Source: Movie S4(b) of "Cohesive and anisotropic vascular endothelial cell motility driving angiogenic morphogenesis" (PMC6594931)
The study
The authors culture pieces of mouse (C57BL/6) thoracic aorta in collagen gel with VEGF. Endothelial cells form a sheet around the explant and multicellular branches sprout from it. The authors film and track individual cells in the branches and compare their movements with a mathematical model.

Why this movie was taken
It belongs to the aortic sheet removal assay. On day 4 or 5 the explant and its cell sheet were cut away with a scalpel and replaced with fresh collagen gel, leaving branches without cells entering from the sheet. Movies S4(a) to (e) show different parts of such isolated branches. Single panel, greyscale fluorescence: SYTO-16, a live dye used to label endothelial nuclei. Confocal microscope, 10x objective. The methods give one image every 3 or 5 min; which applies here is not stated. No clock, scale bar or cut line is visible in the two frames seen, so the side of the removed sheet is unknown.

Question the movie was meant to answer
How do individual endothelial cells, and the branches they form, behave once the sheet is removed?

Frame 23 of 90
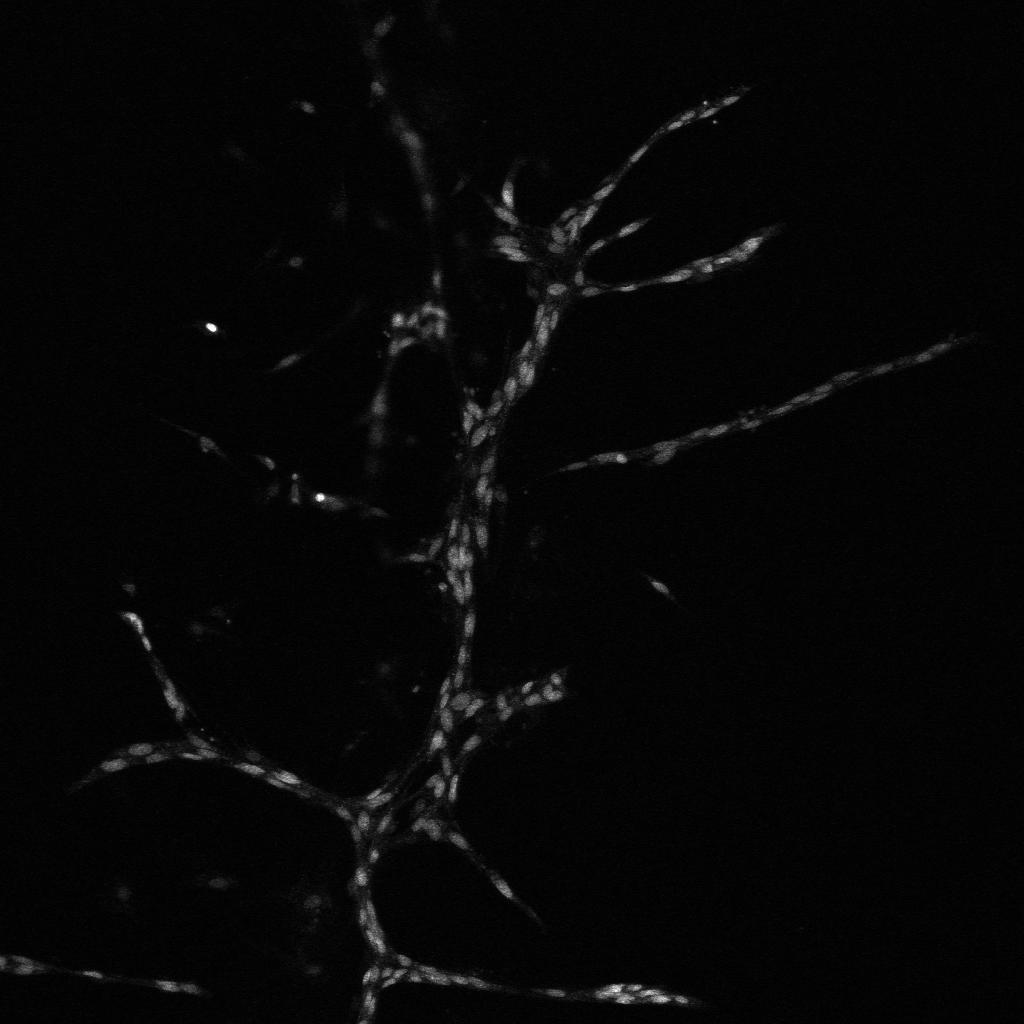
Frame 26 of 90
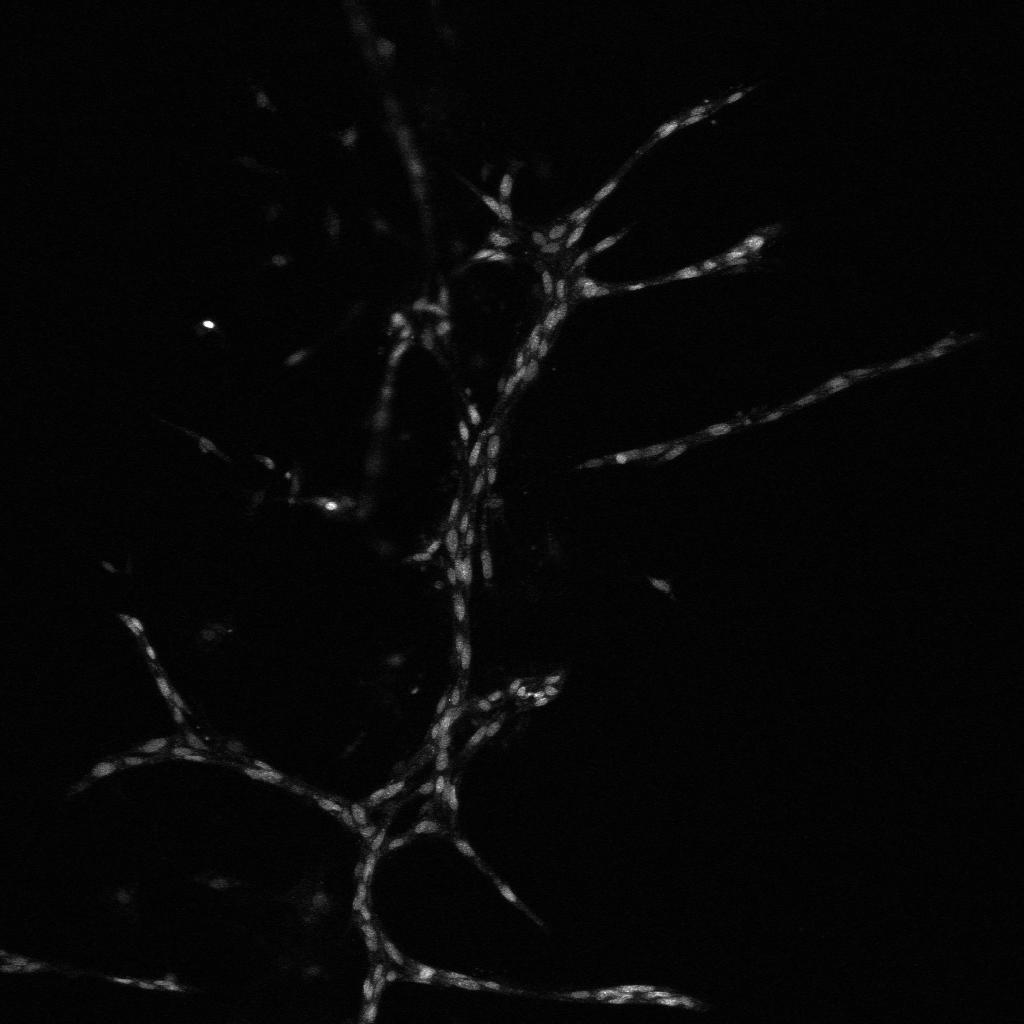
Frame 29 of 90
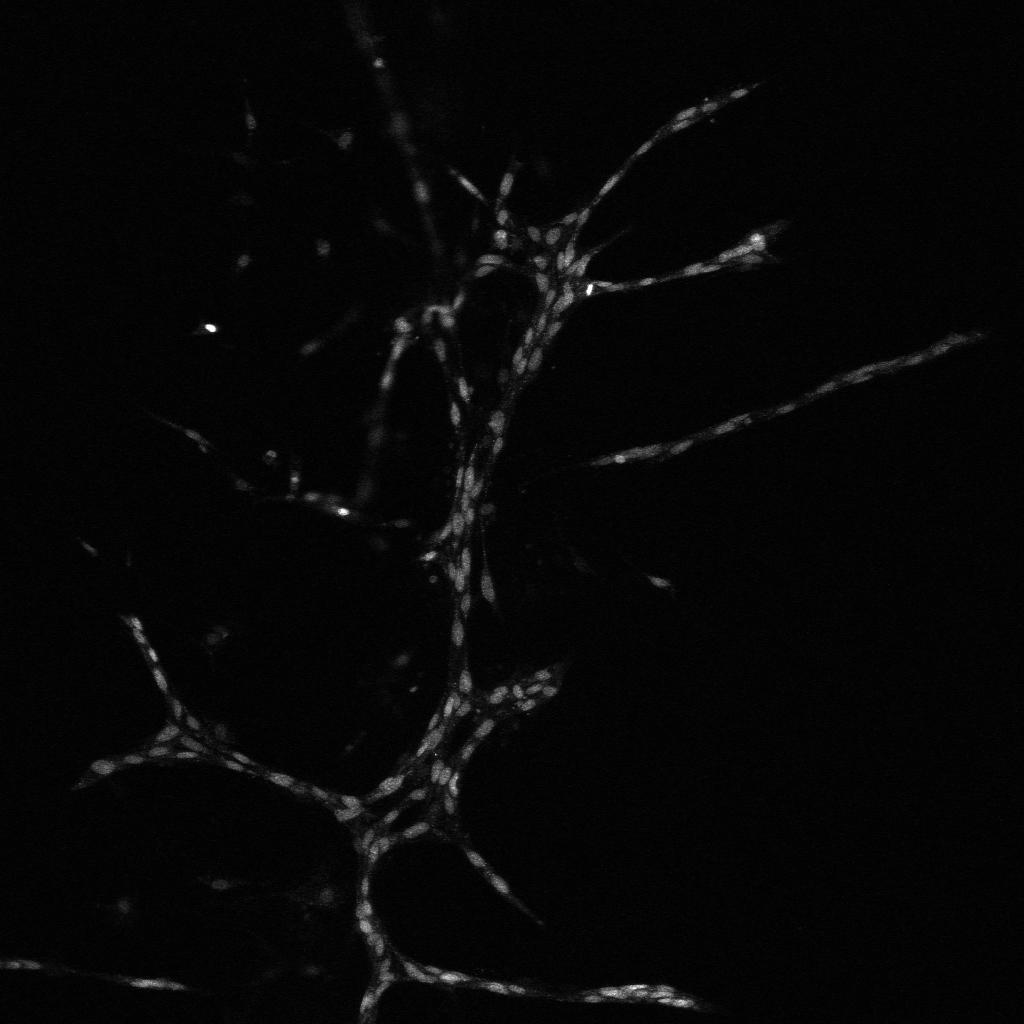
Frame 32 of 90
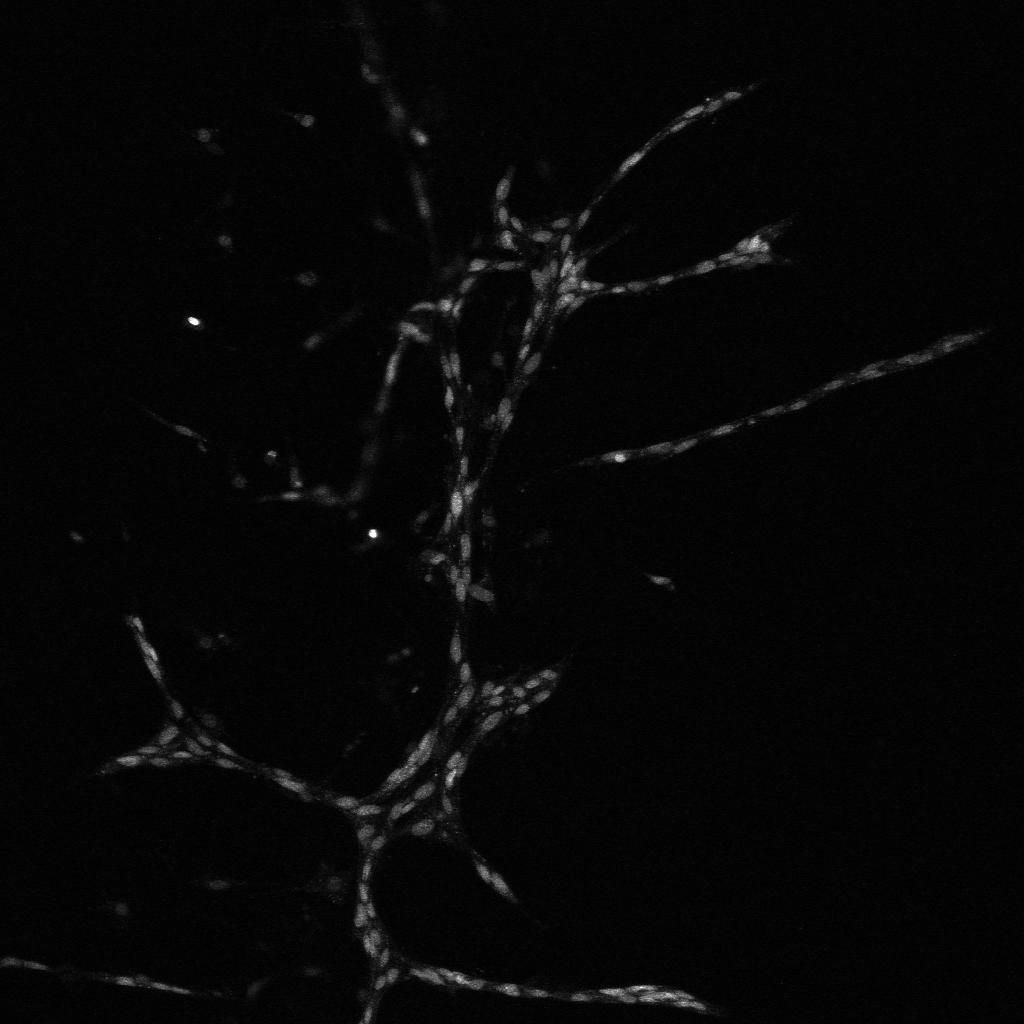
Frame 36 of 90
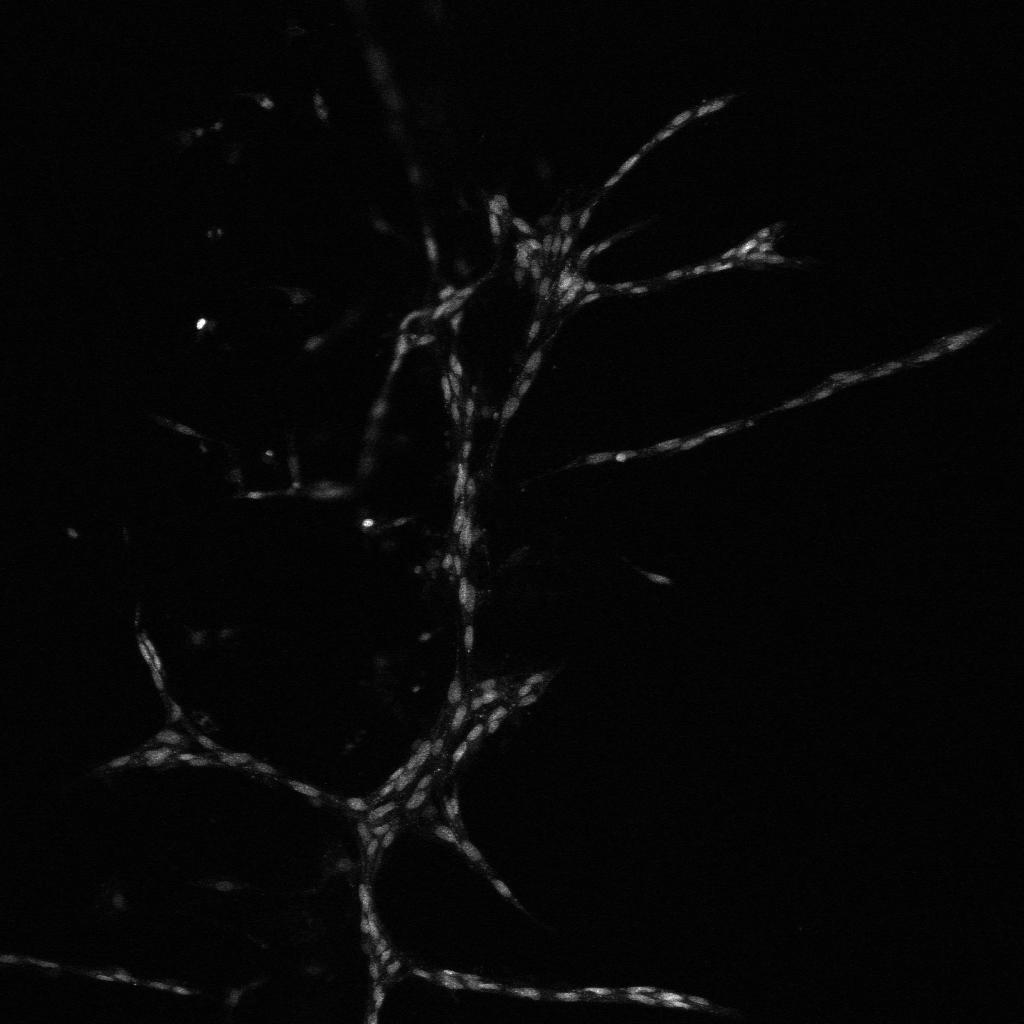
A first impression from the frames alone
A joined strand starts with a sharp bend and straightens into a smooth arc as its tip advances. The descending arm meets the left-hand group at about 26, making an angular corner that is still clear at 36-46. By 61-90 the corner is gone and nuclei follow one smooth oblique path. The strand's far end moves outward late in the movie. A path that straightens after joining suggests tension along the new strand and weak sideways anchorage in collagen, so cells would be reshaping the route and not just using a fixed track. The arm begins partly out of focus, so some of this could be movement in depth.

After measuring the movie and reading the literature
A bent strand of vessel cells becomes straighter
In one movie, one strand of blood-vessel cells that had formed a sharp bend on meeting a neighbouring group later shifted sideways in the image and straightened, for a reason that the movie cannot settle.

The tests that would decide the cause come first, because none could be run: cutting a limb and looking for recoil, blocking myosin, following matrix beads, and a 3D stack. What follows is one strand in one movie.

Seen. A downward arm met a small left-hand group at frames 24-28 and made a sharp corner. On a fixed segment the angle opened from 112 deg at frame 33 to 158 deg at 90 and path/chord fell from 1.23 to 1.02. The strand's crossing of a fixed line moved about 50 px. Drift was small. The observation is confirmed, but without a measured control bend: my control trace placed its corner at the forced end of the path in 7 of 8 frames, and I withdraw it.

Timing. The tip grew into new ground only after 74, when the angle was near 155. But it also moved outward at 35-47 and again, after slipping back, at 62-71, so pulling by the tip is not excluded. Straightening was not steady: it reversed a little at 51-58.

Cause, untested. One bright body on the bend moved about 28 px perpendicular to the chord and about 1 px along it (calculated), which favours the strand moving bodily. It also brightened, so depth or its own motion may contribute, and two of two nearby bodies did not follow. A third limb at the corner parted at about 31, just before a step of 8-11 px. That fits a node losing one of three pulls, but it is one event, the step is about a fifth of the total, and the main step came about 30 frames later, after an apparent reversal of nuclear flow (kymograph). Cells cutting the corner are therefore a close rival. I give cord tension 45%, corner-cutting 35% and movement in depth 15%.

Repeats. No measured repeat in 5 movies opened. In S4(c) a Y that loses a limb looks straighter by eye, but the measured angle did not change clearly; another kink there went by tip replacement.

Prior work. The source text read and Figure 4 do not describe this; the pictures of Supplementary Fig. S3 could not be seen. That sprouts pull on collagen is known, with PMC6946139 the nearest paper opened. What remains new is a description of one strand losing its bend. I found no report of that in limited searches.

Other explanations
1. Cells cut the corner, re-laying the path without cord tension. About 35%. For: apparent flow reversal at about 57, a gap at the corner at 56-58, main step after it. Against: no nuclei seen left on the old path; the one marker moved perpendicular to the chord, but it may be a cell or debris.
2. Movement in depth, or change of focal plane, as main cause. About 15%. For: arm and corner start blurred; corner intensity 23 (34) to 44 (66); marker brightens; 2D images. Against: stem sharpness steady until 78 (0.216 to 0.203, then 0.18); a focus change alone does not easily move a continuous strand 50 px sideways. Strand sharpness was too noisy to decide.
3. Pulling by the tip, alone or with either of the above: outward tip movement overlaps at 35-47 and 62-71, though with no net gain over 47-74. About 4%.
4. Drift: about 1%.

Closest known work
Nearest opened: PMC6946139 (keyword passages): sprouts in collagen pull matrix toward their base and a protrusion shortens on relaxation by cytochalasin D. Same: contractile sprouts in collagen. Left as new: only the description of one joined strand losing its bend; the force is not shown here.
PMC6713949 (opened, keyword passages; review): neovessels deform matrix; cites Korff and Augustin 1999 on tension in the matrix directing sprouts. No straightening of a joined strand in passages read.
PMC6045577 (opened, keyword passages): fusion, pruning and merging of corneal vessels; none on straightening in passages read.
Not opened, search openings only: PMC4832058 (balanced contraction in fly tracheal fusion), PMC6327038 (force-driven network assembly), PMC12304211 (stiffness and branch elongation).

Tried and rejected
Whole-path minimum angle: after about 74 it sometimes jumped to the junction. Main-movie bottom bend as control: corner found at the forced trace end in 7 of 8 frames, withdrawn. S4(a) curves: measured corner jumped between places. S4(c) Y: angle did not show straightening; line profiles mixed in the withdrawing limb. Upper-left arm and other control lines: missed the strand. Focus along strand: too noisy. Marker after 71: probably switched to nuclei. Angle before 33: not measured, first script failed. Speeds: frame interval unknown.

